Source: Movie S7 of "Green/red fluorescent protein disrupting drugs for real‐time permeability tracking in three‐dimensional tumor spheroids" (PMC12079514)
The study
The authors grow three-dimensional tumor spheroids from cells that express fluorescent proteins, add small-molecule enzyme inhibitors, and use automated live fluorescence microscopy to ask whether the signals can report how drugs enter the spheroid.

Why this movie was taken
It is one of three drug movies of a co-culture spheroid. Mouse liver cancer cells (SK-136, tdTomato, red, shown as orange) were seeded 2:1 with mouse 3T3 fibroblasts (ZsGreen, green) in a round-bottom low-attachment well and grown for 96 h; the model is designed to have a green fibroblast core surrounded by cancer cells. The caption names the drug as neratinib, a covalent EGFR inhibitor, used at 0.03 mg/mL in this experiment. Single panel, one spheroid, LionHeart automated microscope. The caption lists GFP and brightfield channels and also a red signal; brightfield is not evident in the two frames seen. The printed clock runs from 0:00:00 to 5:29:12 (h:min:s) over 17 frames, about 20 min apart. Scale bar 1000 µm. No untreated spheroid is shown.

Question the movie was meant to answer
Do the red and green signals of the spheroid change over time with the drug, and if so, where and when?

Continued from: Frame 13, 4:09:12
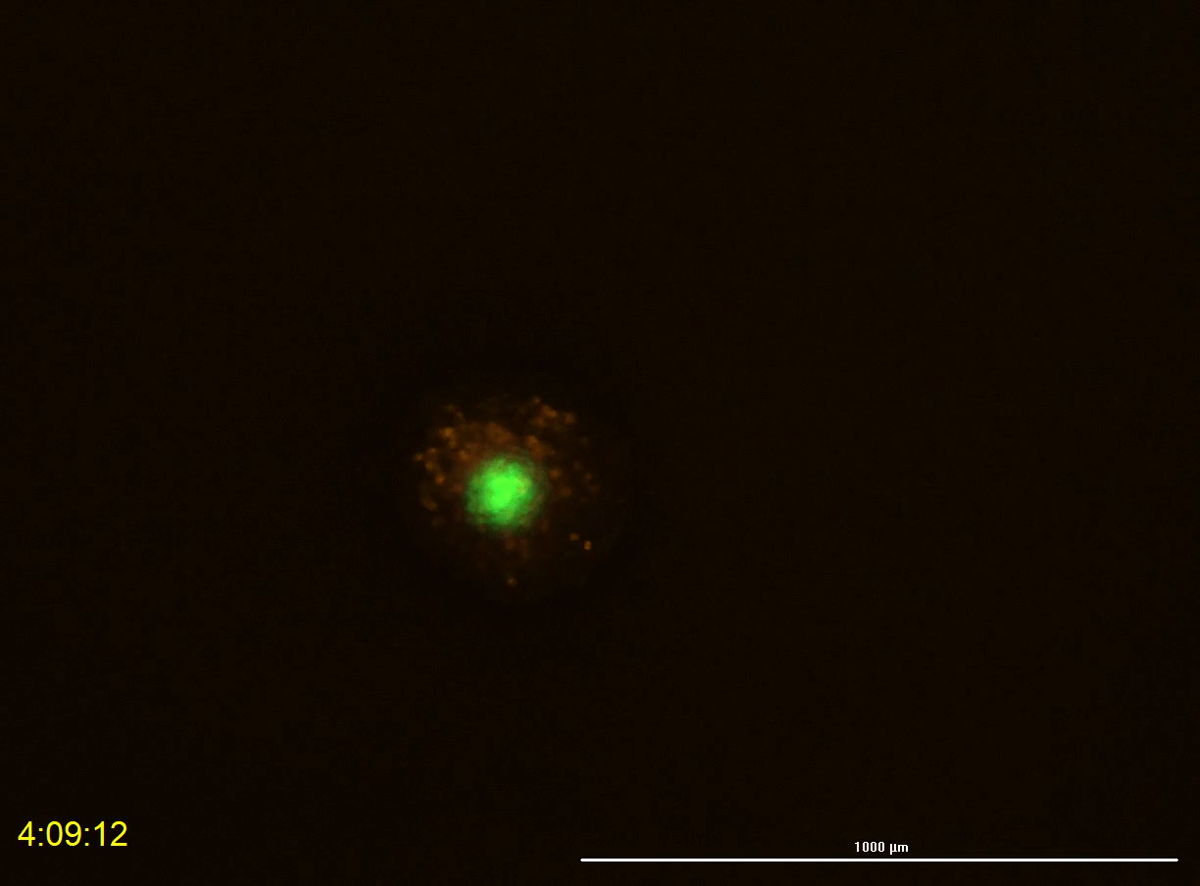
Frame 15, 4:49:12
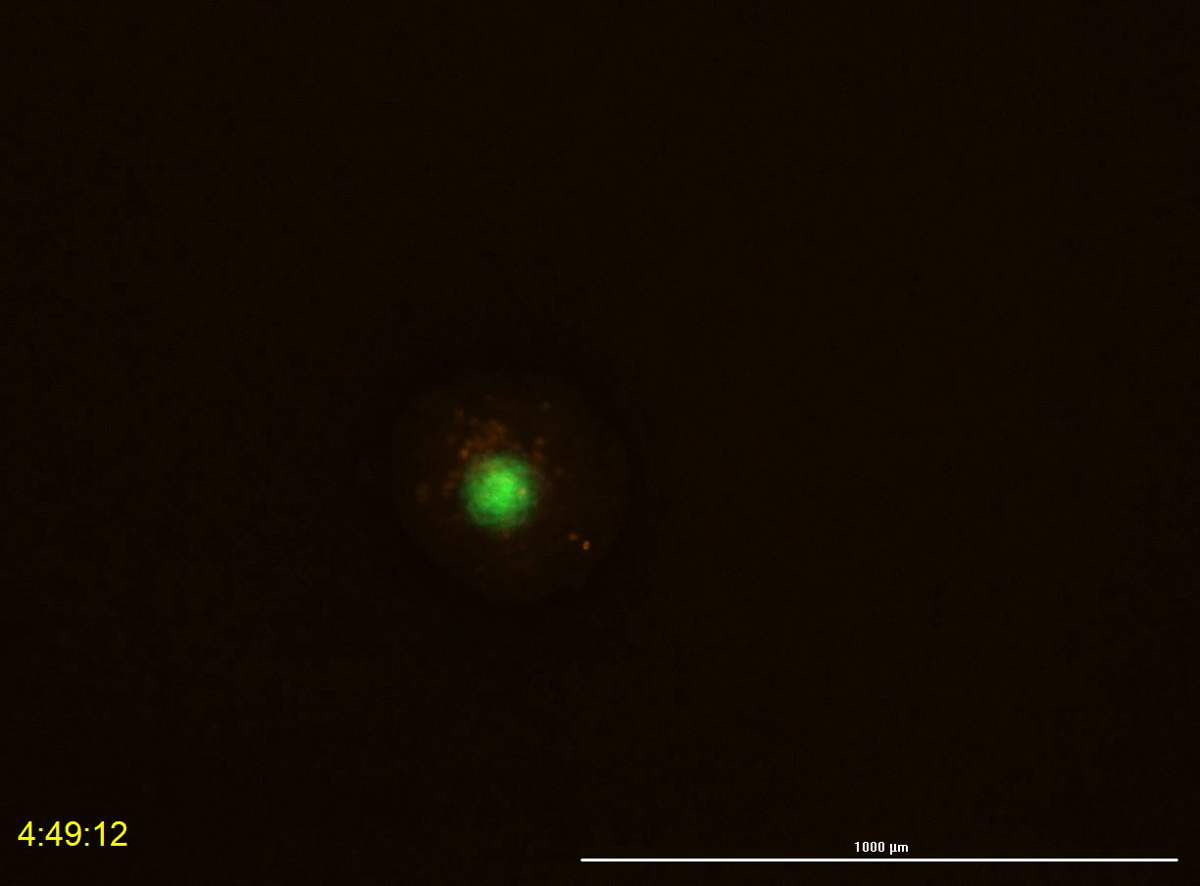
The fibroblast core may now be joining the damage: its ZsGreen dims for the first time, slightly by 4:29 and more afterwards, losing about a fifth overall. The loss is spread across the core, and the brightest centre, which had been at the top of the display range, has probably lost more than it shows. Its cells stay together as a lumpy mass about 125 µm across. Fibroblasts may be starting to leak reporter as neratinib, or toxic products of the dying shell, acts on them. Two tdTomato-bright cells at the far edge do not dim, arguing against general defocus, but a change in the ZsGreen channel alone or bleaching remains possible.

The cancer-cell shell is nearly emptied of tdTomato. Its outer clusters fade over both steps, leaving a thinning patch against one side of the core, consistent with better protection deeper in; the edge cells remain exceptions. A faint disc about 390 µm wide now shows more clearly, probably dead cells still in place with residual or intrinsic fluorescence. This further supports leakage rather than shell detachment or collapse.

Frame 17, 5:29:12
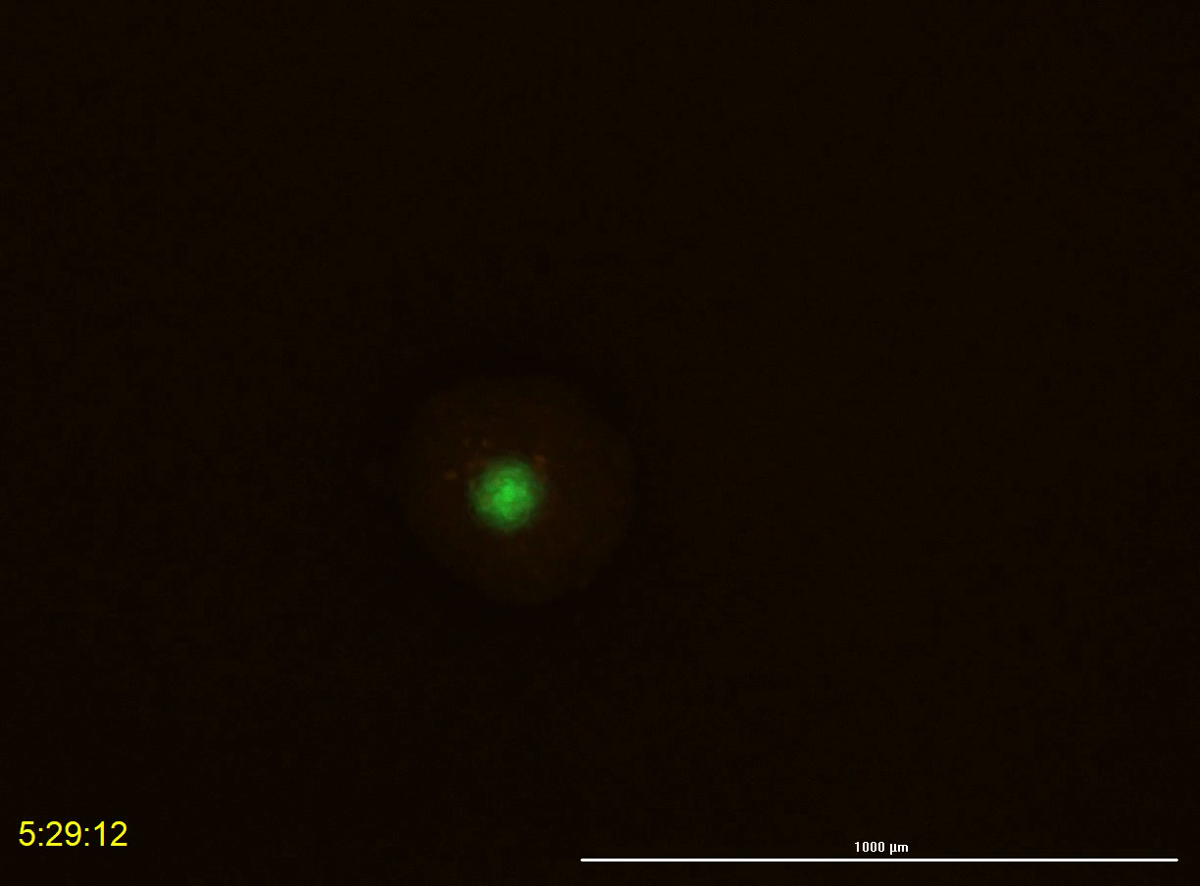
The last cancer cells are giving up their tdTomato, so the shell's damage is nearly complete, while the fibroblast core declines more slowly. Of the two bright cells at the far edge, one is gone by 5:09 and the other by 5:29. Each vanishes within about 20 minutes with little or no dimming beforehand, which fits abrupt membrane failure cell by cell, though detachment is possible at the edge. Their earlier persistence was therefore probably delay, not resistance.

The patch beside the core thins to a few faint specks, yet the dim disc still spans about 385 µm, so dead cells probably remain in place. The disc brightens slightly in parts that had already lost their tdTomato, so more than leftover reporter may be glowing; autofluorescence of dead cells or accumulated drug could contribute.

The core keeps dimming over both steps, now most strongly at its margin: outer fibroblasts lose about a third of their ZsGreen and the centre about an eighth, and the visible core narrows from about 125 to 113 µm without breaking up. That gradient, like the shell-then-core order, fits damage moving inward. ZsGreen forms tetramers, roughly twice the mass of tdTomato, so it may leak more slowly. Without an untreated spheroid, differing sensitivity, reporter retention and bleaching remain alternatives.

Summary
In this model tumor, ZsGreen fibroblasts form a core inside a shell of tdTomato cancer cells, so drug from the medium meets the cancer cells first. Each reporter remains bright while its cells make and retain it. After an early shift, probably rolling plus a brief focus change, both compartments stayed organized until about 1:29. By 2:09 the shell dimmed in patches. By 2:49 its labelled outline had shrunk from about 365 to 300 µm, and the rim had lost far more than the shell next to the core. Loss then slowed and spread cell by cell, leaving scattered bright cells at 4:09 and a few specks at 5:29. A faint disc of about 385 µm remained, so the cancer cells probably leaked protein and died in place rather than detaching or contracting. This is too fast for EGFR blockade to act only by stopping reporter synthesis, so acute, perhaps off-target, toxicity is likely. The fibroblast core brightened as the shell faded, then from about 4:29 lost some 40% of its ZsGreen, latterly most at its margin, but stayed together.

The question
The movie answers this partly. Both signals change: tdTomato declines from about 1:49, retreats at the rim between 2:09 and 2:49, and is almost gone by 5:29, while ZsGreen stays bright through 4:09 and is only partly lost by the end. The 0:49, 2:49, 4:09 and 5:29 frames show this best. The shell-then-core order fits inward drug action, but a clean front is seen only briefly, and cell type is tied to depth. In the same study's neratinib movie of Cal33 spheroids, which carry a single reporter, the signal also retreats inward, from about 275 µm at 0:30 to 190 µm at 2:00, so depth alone can give this pattern. Differing sensitivity may add to it: in other work 3T3 cells needed at least 690 nM neratinib for half-inhibition, against 2–3 nM in HER2-rich lines (PMC6628314), though the dose here is far above both. Bleaching alone is unlikely to set the timing. On the same clock, by 2:49 the shell kept about 5% of its 0:49 tdTomato with osimertinib, 28% here and 55% with afatinib, in one spheroid each. Without an untreated spheroid, neratinib still cannot be firmly named as the cause, and the movie does not show drug position.

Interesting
The dead-looking shell keeps its footprint. Brightfield of the Cal33 spheroid shows a body that stays about 275 µm wide after its reporter is gone, which supports loss in place. Here the faint disc brightens slightly at the end, and a similar disc brightens for over two hours in the osimertinib co-culture after its tdTomato has gone, so it is probably not just residual reporter; autofluorescence or drug fluorescence is possible. A membrane-impermeant DNA dye, caspase and LDH assays, and drug-treated unlabelled spheroids would test this.

Some exposed edge cells outlast deeper neighbours, hold nearly steady brightness for more than an hour, then disappear within about 20 minutes each. Cells may differ in drug uptake, efflux or membrane repair, and cross a threshold abruptly. I am moderately sure of the variation and less sure of its cause, since detachment is possible. Imaging every minute with a death dye, with and without efflux inhibitors, would help.

The fibroblast core brightens mainly between 0:49 and 2:49 and then holds level, while the dense core stays much the same width until 4:09. Probably the fading shell veils it less, although refocus may contribute, and clipping hides part of the rise. My confidence is moderate. Light-sheet volumes, a nuclear label and reporter-swapped spheroids would test this and whether ZsGreen simply leaks more slowly.

